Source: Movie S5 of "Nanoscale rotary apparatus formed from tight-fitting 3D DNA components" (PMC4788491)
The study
The authors use multilayer DNA origami to build a nanoscale apparatus in which a rotor unit is enclosed by two clamp elements that form a bearing, and examine single particles by fluorescence microscopy. No cells or organisms are involved.

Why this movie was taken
It is one of the single-particle recordings of the version whose crank lever is extended with a 430-nm DNA filament. Six cyanine-5 dyes sit at the tip of the lever, so the bright signal reports the tip position; the bearing itself is not labelled in this channel. The bearing carries ten biotins for attachment to a NeutrAvidin-coated, PEG-passivated coverslip. Imaging is TIRF with red (640 nm) excitation, in buffer with 5 mM MgCl2, at about 20°C. It is a single greyscale panel, 23 by 23 pixels, around one particle. Exposure is 50 ms per frame and the recording has about 1500 frames; the file appears to contain many repeated frames. No clock, label or scale bar is visible in the frames supplied, and pixel size is not given.

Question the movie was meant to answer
How do the position and shape of the lever-tip signal behave over time in a single surface-attached particle?

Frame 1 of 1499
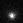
The object is a DNA machine: a rotor sits between two clamp elements that form a bearing, confining it while leaving it free to turn. Biotins hold the bearing on NeutrAvidin, and PEG limits other sticking to the glass. No motor or fuel is described, so any turning should come from thermal collisions, with random direction and no net work. The 430-nm filament enlarges the tip's orbit beyond the roughly 250-nm diffraction blur, letting six Cy5 dyes report the lever's orientation. The recording will test whether the tip sweeps an orbit around a fixed axis, dwells at preferred angles or stays stuck.

In this first exposure, the lever tip has probably spent most of its time in one sector: its signal is concentrated off-centre in the crop, with weaker flanks, rather than spread around a ring. By a rough estimate, a free lever of this length would diffuse through a radian or more in 50 ms, so such a compact core hints at a brief dwell or some hindrance, perhaps from the bearing or surface. The flanks could reflect tip motion during the exposure, but noise and interpolation of so few pixels could also produce them. With the bearing unlabelled, one frame cannot establish the pivot or show rotation.

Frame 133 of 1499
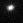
The lever is not stuck: it swings back and forth between two roughly opposite sectors. Its tip leaves the starting sector, returns and leaves again several times, and now sits on the far side. Repeated visits to the same two regions fit a lever turning about a fixed pivot midway between them better than a drifting particle, though the whole origami swivelling on a few biotin bonds could look similar.

With no fuel, thermal kicks probably drive these swings. Midway through the interval the tip signal stretches obliquely around one side of that pivot, as expected if the tip swept part of its orbit within an exposure. The compact, brighter signal now suggests a tighter dwell, so the hindrance inferred earlier seems to be temporary. Friction or weak contacts in the bearing, or with the glass, could create two preferred angles. These sparse views cannot give the direction of rotation, count full turns or exclude other dwell angles.

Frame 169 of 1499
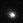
The lever swings away from the far sector and then favours the opposite one, with a brief stay back on the far side around frames 157–160. Its tip signal first broadens toward the pivot, then settles into nearly the same position several times. Between these visits the signal is split between both sectors (frame 148) or stretched across them (frame 157), so the tip probably crossed within single exposures.

Most of the dimming in such exposures comes from the dyes' light being spread along a path. A second, smaller loss is different: from about frame 154 to 166 the tip's total Cy5 light is roughly a fifth lower, even when the signal is compact at frame 160, and it is back to normal by frame 169. Spreading alone cannot explain that. One or two of the six dyes probably entered a short dark state, although a change in tip height within the TIRF field could contribute. Full recovery rules out permanent bleaching here.

Returning to the same spot supports a fixed pivot with a shallow, escapable energy trap, perhaps from bearing friction or surface contact. The path looks like a band rather than a ring, so full rotation remains unproven.

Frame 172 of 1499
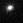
The lever has swung to the opposite side of its pivot, ending the dwell seen in the previous frame. The file shows each camera exposure about three times over, and the tip changes sector from one exposure to the next, so the crossing fits within about 50–100 ms if exposures follow without gaps. Frames 171 and 172 are the same exposure, so they do not by themselves show that the tip has stayed. A 430-nm lever free in water could plausibly turn this far by thermal motion in that time, so the swing needs no motor and suggests little drag between the preferred angles.

The Cy5 signal is now rounder and its total light is unchanged, which suggests that the tip is wobbling over a narrower angle here and argues against dye loss. A faint tail trails back along one side of the pivot, perhaps from brief tip excursions along the orbit or from compression. With no clear intermediate position, the path and direction of this half-turn-like swing remain unknown.

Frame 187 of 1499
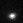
The lever makes another round of swings between the same two sectors and now dwells opposite its frame-172 position. Its tip first stays in the far sector, then gives a dim band spanning both sectors at frame 178, is back in the far sector by frame 182, and has crossed to the frame-1 sector by frame 185. The band therefore probably records a brief visit rather than a completed transfer. Such back-and-forth swings, without a consistent progression, fit thermal hopping between two shallow traps.

The band runs close to the presumed pivot instead of curving well around it. A rigid lever turning flat on the glass should trace a wide arc, so the lever may tilt, flex or carry its mount with it as it crosses. The band's total Cy5 light is close to that of the dwells, so it looks dim mainly because the light is spread out; the tip probably did not spend most of that exposure high above the TIRF field. This weakens my earlier picture of a simple in-plane orbit: the two sectors persist, but the route between them remains unresolved.

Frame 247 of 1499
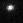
The lever keeps hopping between the same two opposite sectors, crossing at least seven times and ending opposite its starting position. It is found in the starting sector about twice as often as in the far one during this interval, but with only about 20 exposures and so many returns this can be chance. Frequent, irregular crossings fit two wells separated by a barrier that thermal kicks can overcome, and they show no rotation direction.

In frame 237 the Cy5 signal splits into a stronger lobe in the starting sector and a weaker one opposite, joined by a faint bridge. The tip probably divided one exposure between both traps and crossed quickly. Other exposures differ: in frame 205 the band is continuous, with light near the pivot. The two sites lie several blur widths apart, so two sharp dwell spots alone would leave a clear gap; the tip must also have spent time between them, and the tilting or flexing idea stays open. In frame 217 an oblique smear suggests wider wobbling within one sector. The full brightness by frame 247 again argues against lasting dye loss.

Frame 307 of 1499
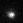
The lever keeps hopping between its two sectors, crossing at least nine times before it ends in the starting sector at frame 307. Both the repeated sites and the lack of steady progression still fit thermal motion about a fixed pivot.

In frame 257 the Cy5 signal forms a dim, continuous band, bowed slightly to one side of the pivot and about as bright midway as at its ends, and a similar band appears at frame 304. The tip therefore probably spent part of those exposures at intermediate positions, in keeping with the filled bands seen before. One bowed band cannot give the turning direction.

The lever's hold on the starting sector is loose and brief. Its signal there is broad and trails toward the pivot at frames 268 and 286, and between these it is compact in the far sector at frame 271 before returning by frame 274. The compact, bright signal at frame 307 suggests a tighter dwell in the starting sector, so confinement there varies.

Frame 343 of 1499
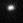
The lever keeps hopping between its two sectors, crossing at least seven times. It is in the far sector at frames 310–313, opposite at frame 316, back by frame 319, opposite again in a compact dwell at frame 328, and in the far sector now after a last visit at frames 337–340. Stays of one to a few exposures are typical, as expected for random thermal switching over a low barrier.

During its visits to the far sector the tip does not sit still. In frame 319 its Cy5 signal dims and spreads from this sector around one side of the pivot toward the other, and in frame 331 it is again dim and displaced inward. The tip probably explored part of its path there without settling opposite. Use of one side could mean the lever swings back and forth over a partial arc, though the fine holes within the band are probably compression.

Now bright again, the signal is elongated across the line joining the two sectors. That fits a tip wobbling along its orbit during this dwell, but full rotation is still unproven.

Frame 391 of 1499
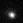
The lever favours the far sector for most of this interval, but it makes at least three stays in the starting sector, at frames 355, 370 and 385, and is there again at frame 391. Each lasts about one exposure before it returns. In frame 361 the tip fills a dim band between both sectors, in frame 367 its Cy5 signal has a faint second patch in the starting sector, and in frame 382 it dims and sends a weak band that way. Short completed visits mixed with incomplete ones are expected for thermal escape from a shallow trap.

Within the favoured sector, the tip signal leans toward one side of the pivot in frame 375, while a faint flank appears on the other side in frame 351. If that flank is not compression, the lever can wobble both ways, which weakens my suggestion of a one-sided partial arc. The compact, full brightness now indicates a tighter dwell with no lasting dye loss; neither full turns nor a preferred direction is shown.

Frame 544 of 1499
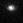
The lever goes on hopping at much the same rate, crossing at least 21 times in about 50 exposures and sharing its time almost equally between the two sectors. No stay lasts more than a few exposures. It is clearly in the far sector at frames 421, 439 and 478, and in the starting sector at frames 454 and 466, before ending in the far one. Frequent crossings with balanced occupancy fit random thermal escape between wells of similar depth.

The crossings do not all look alike. In frames 403 and 493 the tip's Cy5 signal is split into two lobes, one per sector, with little light between, so the tip probably crossed quickly within the exposure. In frames 412 and 472 it fills a dim, oblique band through the pivot region, so there the tip spent time at intermediate positions.

Now the signal is elongated along the expected orbit, with faint flanks on both sides that bend slightly toward the pivot. If these are not compression, the tip wobbles both ways along an arc, further weakening my one-sided partial-arc idea. Full turns remain unproven.

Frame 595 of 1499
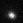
The lever crosses at least nine times, ending opposite its frame-544 sector. Some crossings are abrupt: the tip is compact in the far sector at frame 559 and compact opposite in the next exposure, at frame 562. In other exposures it is unsettled, with its Cy5 signal displaced inward at frame 553, trailing obliquely across the pivot at frame 569, shared between both sectors at frame 571 and filling a band between them at frame 587. This mix of quick and slow transfers fits thermal escape over a low barrier.

The frame-587 band has no dark centre, whereas a rigid lever sweeping flat should light mainly the rim of its orbit. In a companion recording with an orbit of similar size, the tip lights a ring with a dark centre, so neither optical blur nor compression alone is likely to fill this one. A tilting lever, a flexing filament or a swivelling mount therefore remains possible; my preference for wobbling over tilting was too strong. The restored brightness after each spread again argues against lasting dye loss, and turning direction is still unresolved.

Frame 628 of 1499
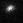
The lever crosses between its two sectors at least five times, ending opposite its frame-595 sector. Most transfers include a sighting of an unsettled tip: dim Cy5 signal fills the space between sectors at frames 601 and 611, and at frame 625 it is shared between both, just before the tip appears in the far sector now. An abrupt hop also occurs, from the far sector at frame 613 to the starting one at frame 616. This mix fits random thermal escape over a low barrier.

The dwell angle within a sector is not fixed. The tip is compact in the starting sector at frame 617, spreads inward at frame 619, and at frame 623 has settled again shifted sideways along the expected orbit, so the trap is probably a broad well rather than one binding point. Now the signal forms a short arc, concave toward the pivot, as expected if the tip wobbles along its orbit; compression residue at the inner edge may exaggerate the curve. This favours in-plane turning during this dwell, but the filled bands still allow tilting or flexing during crossings, and full turns remain unproven.

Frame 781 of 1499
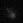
The lever keeps hopping between its two sectors, crossing at least 21 times, but its tip suddenly loses more than half of its Cy5 light. The loss is complete from one exposure to the next, between frames 661 and 664, and total light stays at about 45% of its earlier level at every later sighting here. The tip is compact in the same sector before and after, so spreading does not explain the drop. About three of the six dyes probably bleached or entered a long dark state almost together, though a sudden change in illumination or focus cannot be excluded from one particle. Earlier dimming was smaller and reversed, or came with spreading, so my repeated argument against lasting dye loss no longer holds from here.

The swinging continues after the drop, as expected if the dyes only report motion. At frame 730 the tip fills a patch between both sectors, then at frame 755 its signal lies across the line joining them, consistent with wobbling along the orbit. Dwell positions in the starting sector shift sideways between sightings, supporting a broad well. Full turns remain unproven.

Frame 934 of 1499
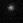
The lever keeps hopping between its two sectors, crossing at least 17 times and ending opposite its frame-781 sector, with somewhat more time in the far sector. The tip's Cy5 signal now peaks at about twice its frame-781 level, but its total light has not risen: it stays near 45% of the level before the drop. The peak is higher because the tip now dwells tightly and its light is concentrated, whereas at frame 781 it was spread out. The lost dyes have therefore not come back, so bleaching becomes more likely than a short dark state.

Unsettled sightings are common. At frame 796 and again at frame 857 the signal is a dim band across both sectors, and at frame 909 it is split unevenly, with the larger share in the sector it occupies now. This again fits thermal escape over a low barrier. At frame 883 the tip spreads broadly across its sector, with an arm reaching inward along one side of the pivot, so it probably wobbled widely. By frame 889 it is in the far sector again. Full turns remain unproven.

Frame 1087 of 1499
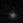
The lever hops steadily throughout, crossing at least 23 times and dividing its time evenly between the two sectors before it ends opposite its frame-934 position. It is in the starting sector at frames 949 and 970, compact in the far one at frames 1000 and 1011, and back in the far one at frame 1048. The tip's peak Cy5 brightness rises and falls with how tightly it is held, while its total light stays near the reduced level, so these changes reflect narrow and wide wobbling rather than dyes returning.

At frame 1036 the tip spreads faintly over both sectors, and at frame 1061 its signal lies close to the pivot, slightly toward the starting sector. These are separate events, since the tip dwelt in the far sector between them. The inward position at frame 1061 is hard to explain by a rigid lever lying flat, unless one exposure averaged a wide arc; tilting, filament flexing or a loose mount remain possible. The current signal is spread unevenly, with arms toward the pivot side, suggesting wobble within the sector. Full turns remain unproven.

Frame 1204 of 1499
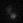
The lever crosses at least 14 times more, with about equal time in each sector. At frame 1126 the tip's Cy5 signal is shared between both sectors, with a weak link; it then dwells brightly in the far sector at frames 1145 and 1165, with a visit to the starting sector at frame 1150 in between. Incomplete and completed crossings still fit random thermal escape.

The routes differ. At frame 1168 the tip's signal lies around the pivot itself, filling the centre. Now it is mainly in its frame-1087 sector, but a faint trail runs from the opposite sector around one side of the pivot, leaving the other side dark. That trail is what a lever sweeping an arc would leave, yet the filled centre at frame 1168 is not, so turning about the pivot is probably combined with tilting, bending or movement of the mount. The two small peaks in the bright patch are too close to separate from noise or compression, so they need not be two binding angles. The light shared between sectors explains why each peak is dim: total light has not fallen further. Turning direction and full turns remain unproven.

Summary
The DNA rotor sits in a clamp bearing fixed to the glass by biotin–NeutrAvidin bonds. Its 430-nm lever magnifies rotor motion, and six Cy5 dyes report the tip. No fuel is described, so thermal collisions probably drive it. The lever starts in one sector (frame 1), is in the opposite one at frame 133, and hops between these two throughout. The file shows about 500 distinct exposures, each repeated about three times, so at 50 ms each it spans about 25 s. At least 200 crossings occur, roughly eight per second, and a typical stay lasts one to four exposures. The two sectors are occupied about equally, though the far one holds the tip more tightly. Some crossings finish between one exposure and the next (169–172, 559–562); in others the tip signal spreads across both sectors (257, 587, 857). About a fifth of the light is lost briefly and regained (154–169). Between frames 661 and 664 total light drops in one step to about 45% and never recovers. Hopping continues unchanged to the end.

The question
Largely answered for this particle. The lever tip alternates between two opposite sectors at about the same distance from a stable centre (compare frames 1, 187 and 391 with 628). The signal's shape changes with this motion: compact in tight dwells (391), arc-like during wobble (628), and split or banded when the tip visits both sectors (237, 587, 1204). Peak brightness follows this shape, while total light stays nearly constant apart from the losses above. This supports random, reversible switching between two preferred orientations. In a companion recording (Movie S4) the tip instead occupies a ring of similar radius with a dark centre. This movie does not show a complete ring, a consistent direction or full turns. Because the bearing is unlabelled, it also cannot prove where the pivot lies or exclude swivelling of the whole particle.

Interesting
1. The lever prefers two nearly opposite orientations with similar occupancy, and hops about as fast as a free lever should diffuse, so the wells are probably shallow. Bearing contacts, the surface or a skewed mount could create them. In another origami rotor, slight bending of the base plate gave two minima about 180° apart and about one thermal energy deep (PMC11066961); a camshaft in an origami stator pauses at designed orientations without directional bias (PMC8654862). Confidence is high for the preference, low for its cause. Test: label the bearing in a second colour, compare many particles, and vary magnesium, bearing fit and surface passivation.

2. The tip's light often fills the centre (587) or lies close to the pivot (1061, 1168), unlike a rigid lever turning flat and unlike the dark-centred companion recording. Tilting, filament bending or a loose mount could explain this. Total light falls by only about 5% in unsettled exposures before the drop, so long periods far above the TIRF field seem unlikely. Confidence is moderate to high for the filled centre, low for its cause. Test: use shorter exposures, three-dimensional tracking and a stiffer lever.

3. More than half of the Cy5 light disappears in a single step (661–664) while the tip stays in one sector, and it does not return; about three dyes probably bleached or went dark almost together. The companion recording also loses light in steps. The brief earlier loss probably reflects a reversible dark state. Confidence is high for the step, moderate for its cause. Test: track total light with a locked-lever control, and vary laser power and the photostabilising buffer.

